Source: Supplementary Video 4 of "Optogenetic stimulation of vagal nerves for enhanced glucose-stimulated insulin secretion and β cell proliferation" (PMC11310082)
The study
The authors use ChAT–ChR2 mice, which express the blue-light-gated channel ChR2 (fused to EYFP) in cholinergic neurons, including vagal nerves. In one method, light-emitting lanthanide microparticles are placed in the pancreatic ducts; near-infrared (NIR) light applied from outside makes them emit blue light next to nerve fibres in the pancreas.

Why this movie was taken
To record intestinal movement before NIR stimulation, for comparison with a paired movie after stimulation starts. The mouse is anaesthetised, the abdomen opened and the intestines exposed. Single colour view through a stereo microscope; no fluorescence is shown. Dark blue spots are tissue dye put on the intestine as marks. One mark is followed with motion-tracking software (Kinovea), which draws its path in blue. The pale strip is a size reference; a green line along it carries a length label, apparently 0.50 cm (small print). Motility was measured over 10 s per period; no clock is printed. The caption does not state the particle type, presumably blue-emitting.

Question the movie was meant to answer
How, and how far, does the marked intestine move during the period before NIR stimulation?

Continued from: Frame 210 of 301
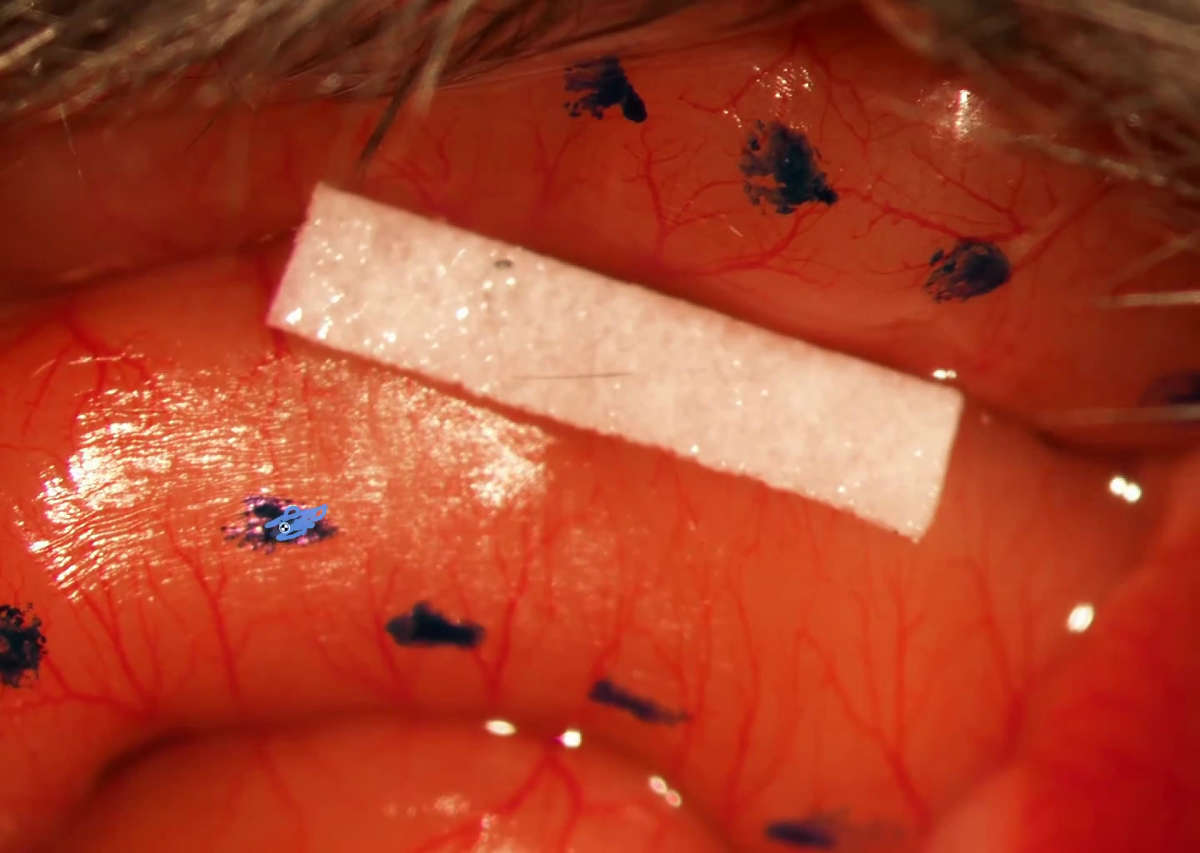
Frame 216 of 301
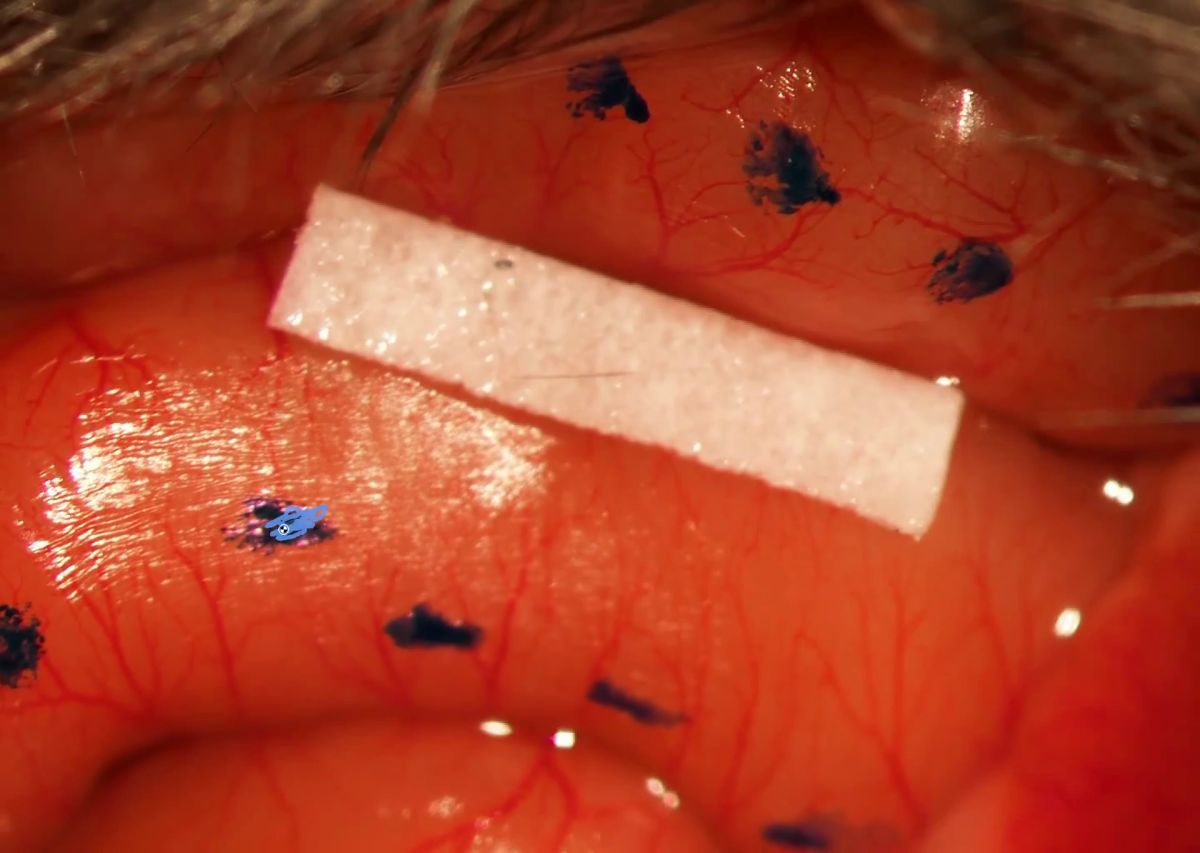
The eighth jolt passes through the exposed gut, again most likely a breath rather than muscle contraction. The tracked mark swings about 80–90 µm back along the loop, peaks about 0.1 s in and returns to within roughly 15 µm. The upper loop and strip swing a similar distance together, and the upper loop finishes about 25 µm beyond its start. Spacing to the next mark stays near 1.3 mm and no constriction ring forms.

The near-complete return is informative: with the loop at rest beforehand, the breath leaves little offset. The 50 µm left after the sixth jolt therefore more likely reflected the second lift already reversing than sluggish recoil. The farthest mark is still about 40 µm short, and highlights on the adjacent wall remain displaced, so that end is recoiling more slowly or still tilting.

This peak follows the seventh by about 0.9 s, keeping breathing near 65 per minute. The crease highlights barely change, giving no sign of a third lift yet.

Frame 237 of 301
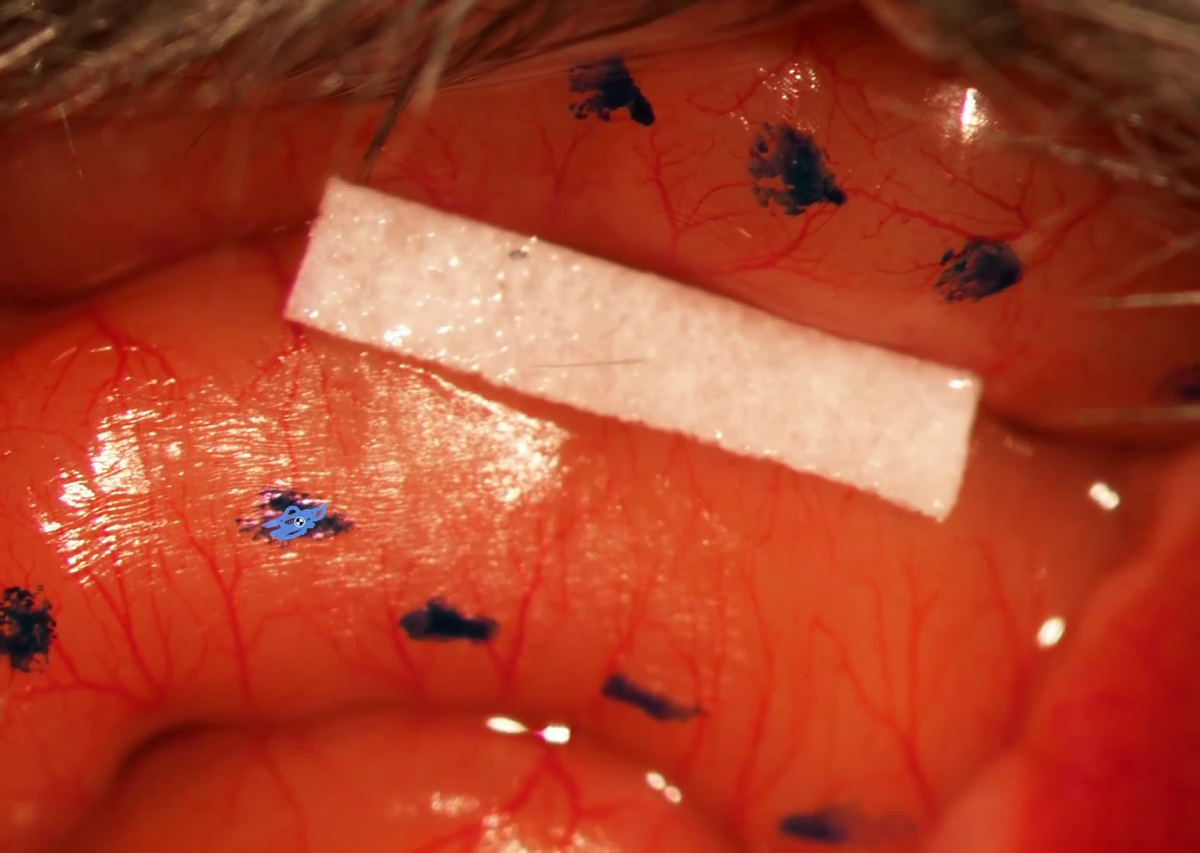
The lower loop begins a third slow lift toward the scale strip, repeating the earlier drifts. Breathing recoil left only about 15 µm to recover, yet the tracked mark glides about 150 µm, first along the loop and then also toward the strip. The next mark keeps pace, their spacing stays near 1.3 mm and no constriction ring forms, so this wall is still probably being carried. The farthest mark moves about 160 µm, and the strip's far end rises about 145 µm. The upper loop shifts no more than about 70 µm along its length, too little to explain this.

The wall beyond the next mark starts to widen across the loop again, as in the second lift. Late in the glide, highlights along the crease move together and join while those by the deep-red loop shift. Rolling of the lower loop, pushed or released by its neighbours, fits this; relaxing circular muscle could contribute. Lifts have now begun roughly 3 and 4 s apart. That suggests a recurring motion, slower than expected slow waves, but does not establish its pacemaker.

A final slip back of about 20 µm may be the ninth breath's onset.

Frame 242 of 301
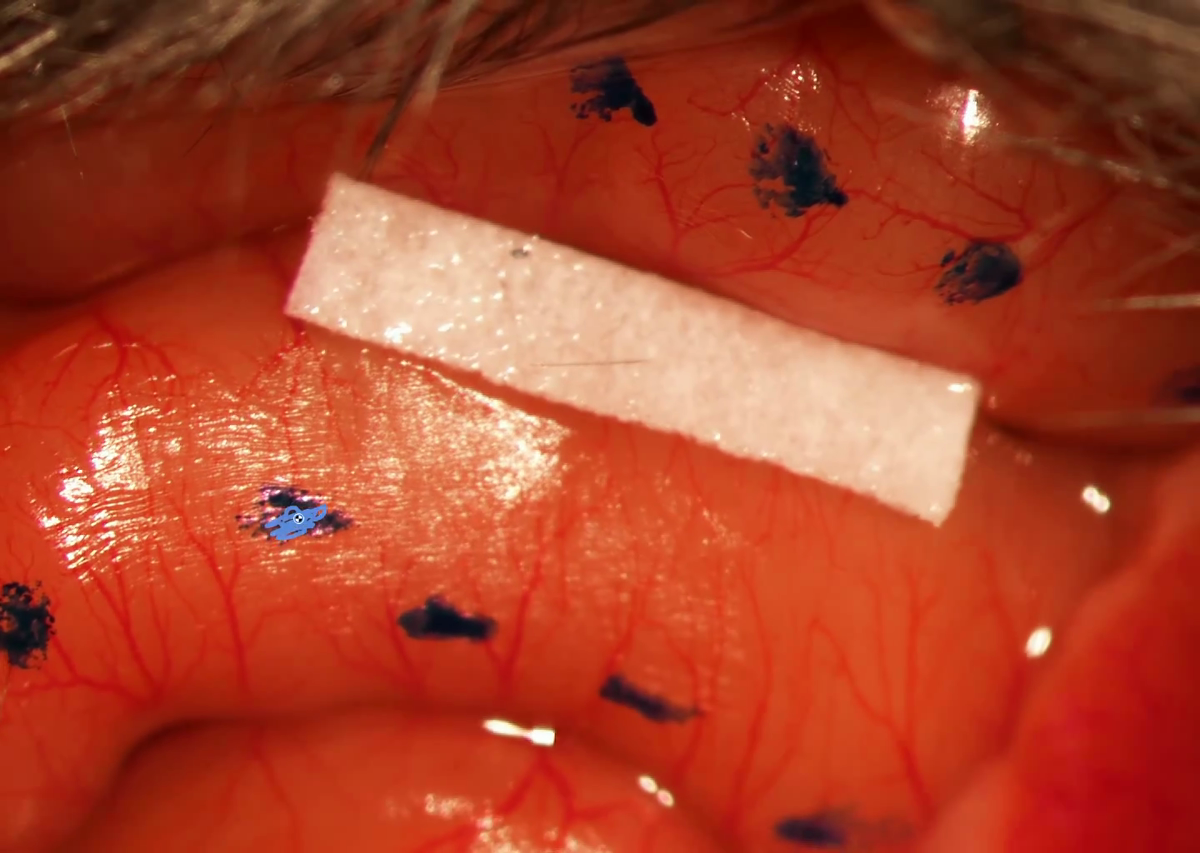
A ninth breath most likely jolts the exposed gut, so the small slip ending the last interval was its onset. The tracked mark swings about 100 µm, mainly back along the loop, peaks about 0.1 s in and then recoils rapidly. The upper loop and strip swing out and return with it. This peak follows the eighth by about 0.9 s, keeping breathing near 65 per minute.

The lower loop does not simply regain its position. The tracked mark returns along the loop but finishes about 25 µm nearer the strip, whose adjacent end has risen slightly. The farthest mark remains about 35 µm back, and the strip's far end has sunk slightly. Highlights beside the deep-red loop are also displaced, so the lower loop has probably rotated: lifting continues at one end while the other settles or recoils more slowly. Spacing to the next mark stays near 1.3 mm with no constriction ring, so local shortening along the loop remains undetected.

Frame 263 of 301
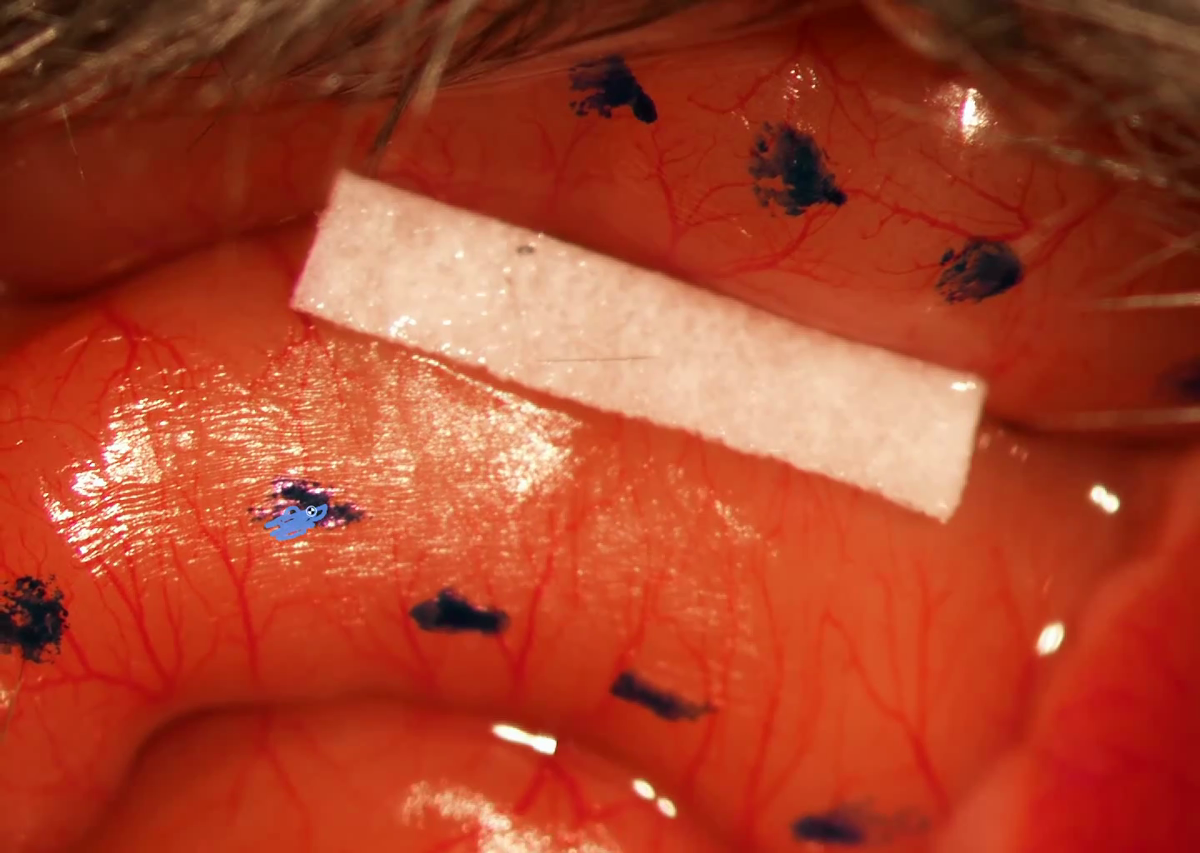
The lower loop completes its recoil from the ninth breath, continues its third lift a little further, then nearly stops. The tracked mark travels about 110 µm along the loop and toward the scale strip. Nearly half of this comes in the first 0.1 s, as expected for recoil, and the rest is a slow creep that levels off within about half a second. The mark now sits near the strip-ward limit of its drawn path, so this lift is probably close to its peak.

The farthest mark also recovers, by about 125 µm, so its earlier lag was mainly slow recoil rather than lasting rotation. Spacing to the next mark stays near 1.3 mm and no constriction ring forms. Beyond that mark the wall regains its full visible width across the loop and the crease draws away from it, as at the end of the second lift. Lifting and reopening of the flank therefore go together, as expected if the loop rolls, with or without circular relaxation. Crease highlights themselves change little.

At the end, the upper loop slips back about 20–30 µm while the lower loop barely moves. About 0.8 s after the ninth peak, this may be a tenth breath's onset.

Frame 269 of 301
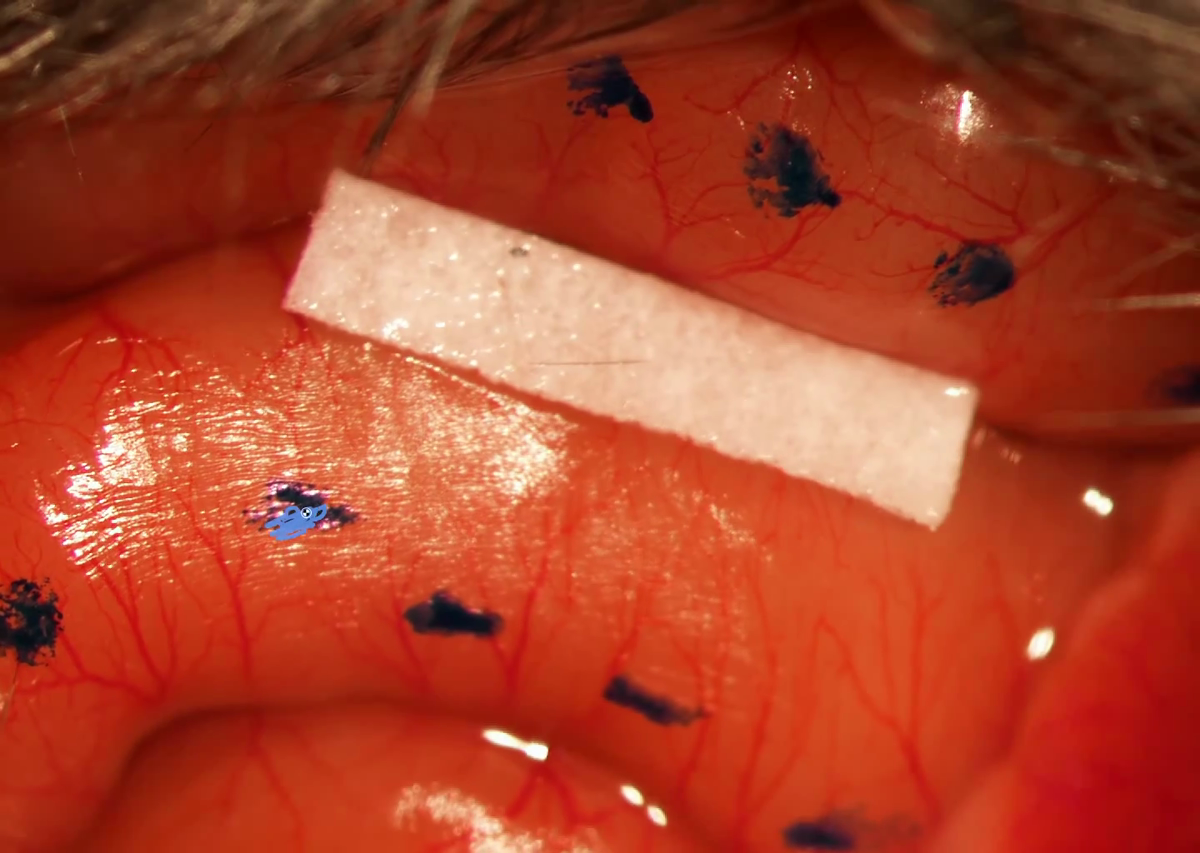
The tenth breath now passes through the exposed gut, confirming the onset suspected from the upper loop's earlier slip. The tracked mark swings roughly 115 µm, mainly back along the loop, peaks about 0.1 s in and has recovered well over half by the end. The upper loop swings about 95 µm in the same direction, peaks at about the same time and has recovered by a similar share. The shared timing and partial return point to body-wall motion, with recoil still under way. Spacing to the next mark stays near 1.3 mm and no constriction ring forms, so shortening along the loop remains undetected.

The tracked mark's remaining 40 µm offset lies mostly along the loop, with little away from the scale strip, and the crease highlights keep their form as they shift. The third lift therefore has not clearly begun to reverse. This peak follows the ninth by about 0.9 s, so breathing stays near 65 per minute across ten jolts.

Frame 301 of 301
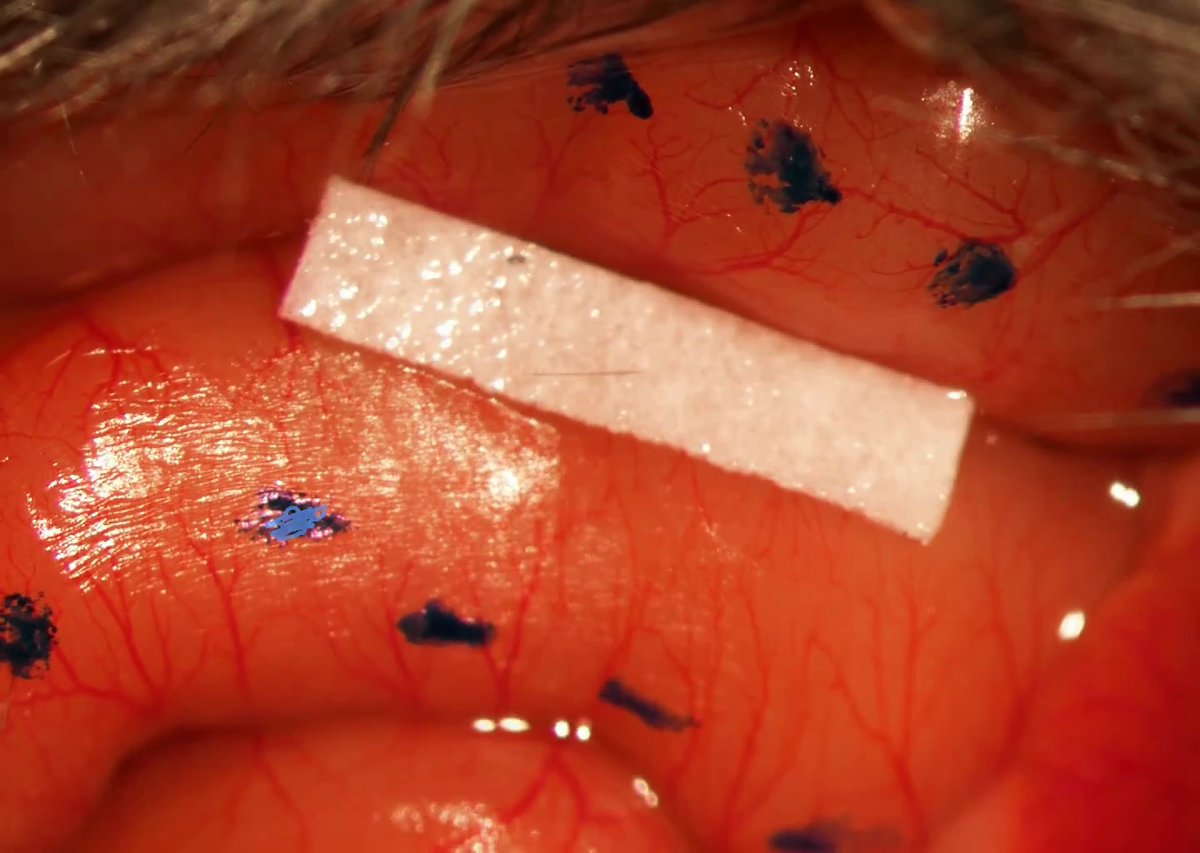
The lower loop finishes recoiling from the tenth breath, its third lift reverses, and then an eleventh breath jolts the gut. The tracked mark regains about 30 µm, then glides roughly 75 µm back along the loop and away from the scale strip. The strip sinks with it, while the upper loop moves only about 20 µm. Mark spacing stays near 1.3 mm and no constriction ring forms. The crease highlight splits and re-forms as several spots.

About 0.9 s after the tenth peak, both loops and the strip swing back together, the tracked mark by about 150 µm, and recoil within a few frames. Eleven jolts average about 65 per minute. By the end, the wall beyond the next mark has narrowed again by about 2% across the loop and the crease has moved closer, as in earlier reversals.

Reversals recur about every 4 s, roughly 15 per minute, well below the expected slow waves. The loop probably rolls with each one, through a neighbour's push or weak circular contraction of its own wall; neither is seen directly. Over this baseline, breathing and slow drift keep the mark within about 0.45 mm, with no clear shortening along the loop. The stimulated record must exceed or differ from this background.

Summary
Small-intestinal muscle is known to be paced by interstitial cells of Cajal. Enteric neurons, influenced by vagal cholinergic fibres, govern when those slow waves become strong contractions. None of these cells is visible here; only wall motion is. Times assume 301 frames span 10 s.

Two motions overlapped. Eleven brief jolts, probably breaths, moved the loops and scale strip together, swinging the tracked mark roughly 110–190 µm from onset to peak. Each peaked about 0.1–0.2 s after onset, and from the first (about 0.6 s) to the eleventh (about 9.7 s) they recurred at about 65 per minute. Between jolts, the lower loop drifted toward the strip during about 0–1.4, 3.3–5.1 and 7.1–8.7 s. It drifted back around 2, 6 and 9.5 s, while the upper loop moved less.

These drifts came with a change across the loop. The flank beyond the next mark widened with each lift and narrowed by about 4–5% between lifts, while its length changed by less than about 2%. The strip lying on the loop tilted in step, so the loop probably rolled about its length. Weak circular contraction and relaxation could contribute. The tracked mark's spacing to the next mark varied between about 1.27 and 1.32 mm and no constriction ring formed, so no clear shortening along the loop was seen.

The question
The marked intestine swings back and forth mainly along the loop, with slower shifts toward and away from the strip. Its whole path stays within about 0.45 mm, and it ends less than 0.1 mm from its start. Single breaths move it about 0.1–0.2 mm, and slow drifts about 0.1–0.2 mm each way.

The movie answers how far the mark moves clearly: frames 76, 155, 216 and 301 show a compact, tangled path. It answers how only partly, because the tracker mixes breathing, rolling or carriage and any muscle activity. Frames 44, 155 and 263 show lifts; 70, 183 and 289 show reversals; 76, 161, 188 and 293 show breaths; 40 and 112 show the flank wide and narrow. This baseline alone cannot show what stimulation does.

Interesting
First, the lower loop's drift recurs about every 4 s, near 15 per minute. It could reflect contractions in a hidden neighbour, perhaps on every second or third slow wave (about 37–40 per minute in mouse small intestine [PMC7817771]), or slowed pacing through cooling or anaesthesia. Confidence is moderate that it recurs (three lifts) and low for the cause. Recording for minutes with dye marks on all loops, serosal electrodes and temperature control would test this.

Second, the wall narrows and widens across the loop with hardly any change along it. Circular muscle would do exactly this, but a loop rolling under one fixed camera would too, and the tilting strip shows that rolling occurs. Spacing between marks along the loop is nearly blind to circular muscle, so quiet spacing does not mean a quiet wall. Confidence is good that large longitudinal shortening is absent, and low that circular muscle is inactive. Two-camera diameter and strain mapping with calcium imaging, then bethanechol to test responsiveness, would separate these.

Third, breaths move loops unequally, and the lower loop's far end often swings more and recovers later. Mesenteric tethering or contact with neighbours may explain this. Confidence is moderate, since tilt affects the measurements. Ventilating at a set rate, pausing briefly and subtracting the respiratory component would test it and isolate true motility.

